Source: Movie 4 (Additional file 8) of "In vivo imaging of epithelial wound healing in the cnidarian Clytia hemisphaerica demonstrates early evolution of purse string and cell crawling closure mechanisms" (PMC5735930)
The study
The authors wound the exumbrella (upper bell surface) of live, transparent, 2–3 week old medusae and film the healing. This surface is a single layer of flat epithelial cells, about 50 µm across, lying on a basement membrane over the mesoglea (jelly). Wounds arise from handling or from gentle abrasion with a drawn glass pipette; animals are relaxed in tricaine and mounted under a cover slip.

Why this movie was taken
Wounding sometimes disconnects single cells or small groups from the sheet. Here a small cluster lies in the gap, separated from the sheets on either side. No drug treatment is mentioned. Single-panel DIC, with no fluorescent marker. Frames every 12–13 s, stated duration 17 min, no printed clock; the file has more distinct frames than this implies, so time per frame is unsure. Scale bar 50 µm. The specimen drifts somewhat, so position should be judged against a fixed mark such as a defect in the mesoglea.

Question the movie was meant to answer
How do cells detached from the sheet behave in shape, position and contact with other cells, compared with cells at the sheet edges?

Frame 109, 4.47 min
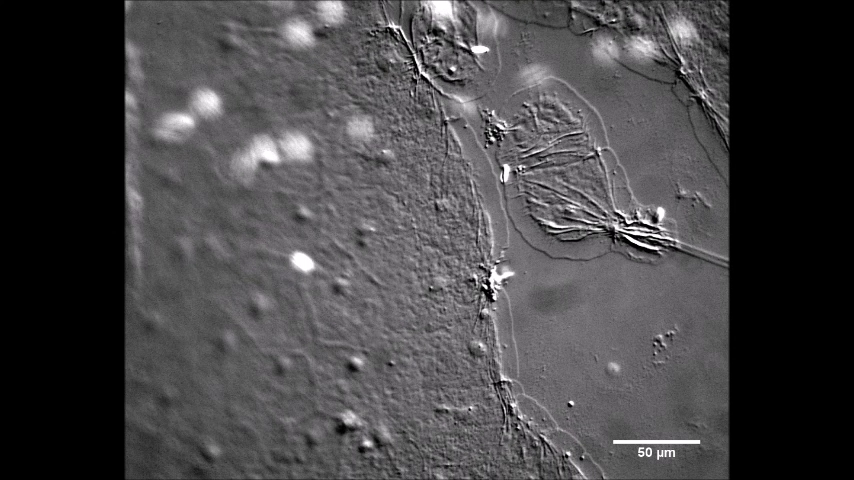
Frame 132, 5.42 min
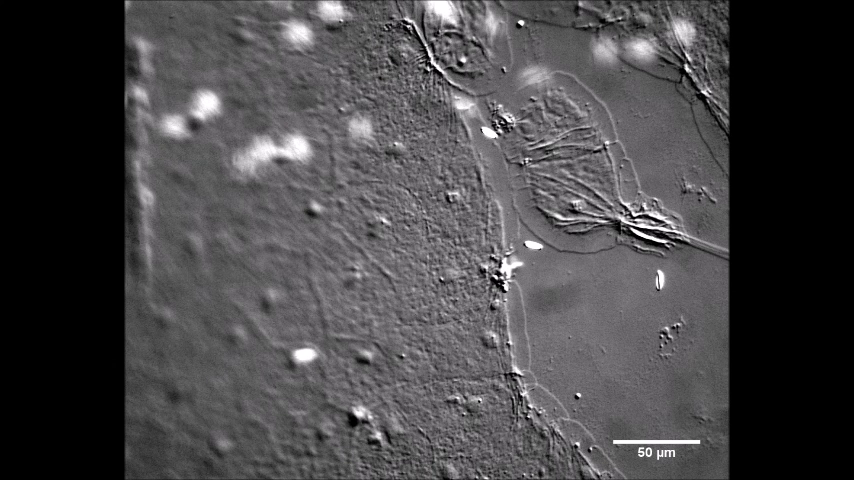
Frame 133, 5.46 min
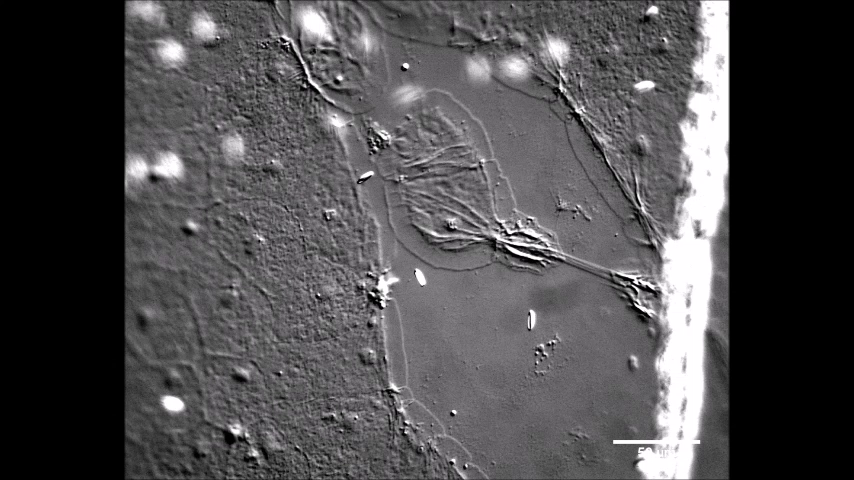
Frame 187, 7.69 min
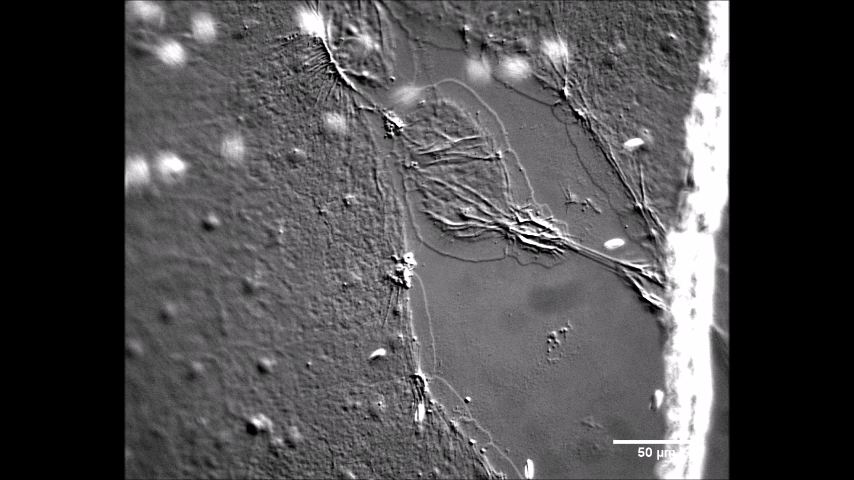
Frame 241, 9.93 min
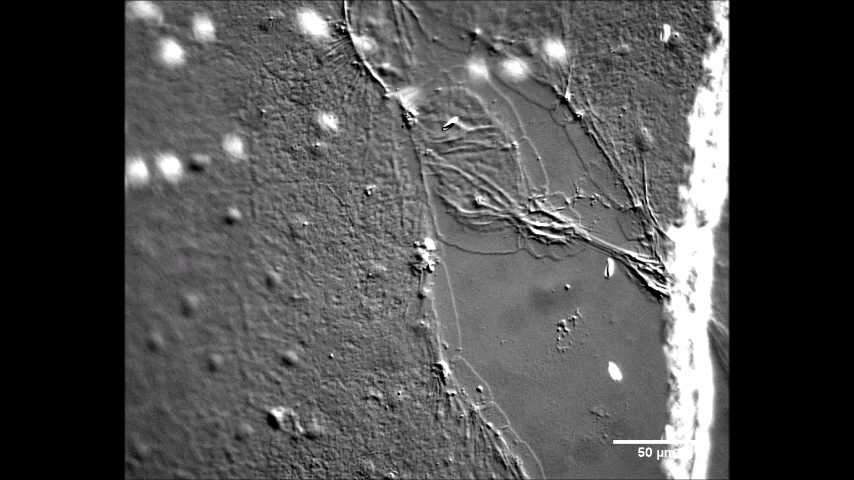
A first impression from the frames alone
Each new seam turns into a thick, pleated ridge minutes after lamellae meet, while the neighbouring gap stays open. Seen: lamellae first meet as a thin line with flat bands on either side. The bands then narrow and the line becomes a thick, straight ridge with pleats roughly perpendicular to it. This happens at the lone cell first (about 4 min), then on the cluster's left side (about 10-12 min), then along its upper right boundary (about 15-16 min). The cluster's old internal junction never thickens in this way, so new seams look different from a mature junction. Known from related Clytia work cited in the notes: lamellipodia that run out of exposed basement membrane retract and contraction follows. Inference: the switch from crawling to contraction is decided locally, contact by contact, and not once for the whole wound.

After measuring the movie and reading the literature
Freshly joined wound edges tighten one by one
In this one jellyfish skin wound, three of three new joins between stranded cells and the advancing sheets turned into thick ridges a few minutes after the cell fringes met, while nearby gap was still open, as the source paper already describes in general.

No actin, myosin, laser cut or z-section exists for this specimen, so what drives the ridges, and what triggers them, is untested here. What can be tested is order, place and length.

A small cluster and a lone cell lie stranded in a jellyfish epithelial wound while sheets advance on both sides. After registration on the mesoglea defect, three of three new seams become thick ridges after contact: lone cell with left sheet (contact about f25-37, ridge f67-79), cluster with left sheet (f169-193, then f253-289), cluster with right sheet (f313-337, then from f361). Relief rises roughly three- to fourfold at each (58 to 236, 53 to 180, 58 to 183 grey levels), while the open left margin shows no trend. Pleats follow clearly at two of three.

At the one seam where length could be tracked, the end marks approach by about 22%, whereas two marks on the adjoining open margin keep their distance (119-124 px). At that seam the shortening is local, which favours contraction over heaped edges. It was not measured at the other two.

Several results go against the first reader. The cluster's internal boundary is no quiet control: its relief doubles early and folds form along it. Ridges and pleats also occur on margins still facing gap, here and in Figs 2 and 4. The cluster is puckered from frame 1. Cluster-left relief falls back to 91 at the last sampled point.

Elsewhere, two of two clear uninhibited movies show pleated seams after closure, by eye. In one of one blebbistatin movie a measured seam stays flat, at about twice the sheet's own texture, against over six times at the cluster-left seam. None has a captured cluster.

The source paper already reports that seams contract almost immediately after zippering, progressively and not synchronously, with seam actin and a myosin II requirement (Figs 3 and 6). Its Fig. 5 and Movie 4 legend mention zippering and capture of these very cells, without timing each seam. A 2026 Clytia paper reports cables assembled before closure and argues that loss of exposed basement membrane, not contact, triggers contraction. Contact and covering of the membrane coincide in this movie, so it cannot choose.

Local, seam-by-seam timing in this wound is supported; contact as the decision is not established. What remains beyond print is a small measurement from one animal, and I score it low.

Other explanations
1. Contact or junction formation is itself the trigger (a sub-question about the trigger, not an alternative to contraction): fits the order at 3 of 3 seams, but contraction without contact is reported at damaged membrane and debris; about 20% as sole trigger. 2. Overlapped or heaped cell edges make the ridge without contraction: against it, 22% shortening at one seam with an unchanged control margin, and flat blebbistatin seam; no z-section, and shortening was not measured at 2 of 3 seams; about 6%. 3. Focus, drift or contrast artefact: against it, the open margin shows no trend and sheet texture is nearly steady; about 2%. 4. Passive folding as the advancing sheets push or pull the captured cells: supported for the cluster's own folds and margin pleats; as main cause of the seam ridges about 7%.

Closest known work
Nearest: PMC5735930, the source (opened): same process, same specimen, general statement of progressive, asynchronous seam contraction. Left over: seam-by-seam timing around captured cells and the 22% shortening with an open-margin control, from one movie. PMC13329811 (opened, passages and small-wound sections): cables assemble between lateral junctions before closure, coexist with lamellipodia with little contraction, contract once lamellae cover the membrane; rejects contact as the trigger. It speaks directly to the first reader's inference and differs in using fixed actin stains and not following captured clusters in the passages read. PMC10620158 (opened by search words only): eATP signalling; nothing on seam-by-seam contraction in those passages. PMC7008250 (abstract only): mouse neural tube zippering.

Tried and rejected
A whole-field orientation measure of ridges across movies was noisy, did not follow the visible relaxation in Movie 2, and was discarded; Movies 2, S2 and 7 are therefore judged by eye only. The hand-anchored right-margin line mixes the old margin ridge with the lower right seam, so it is used only for relief before contact. Pre-contact values on the cluster-left line are unreliable because a lamella edge crosses it. The internal junction was rejected as a clean negative control. Contraction was not measured at the lone-cell or right seams.

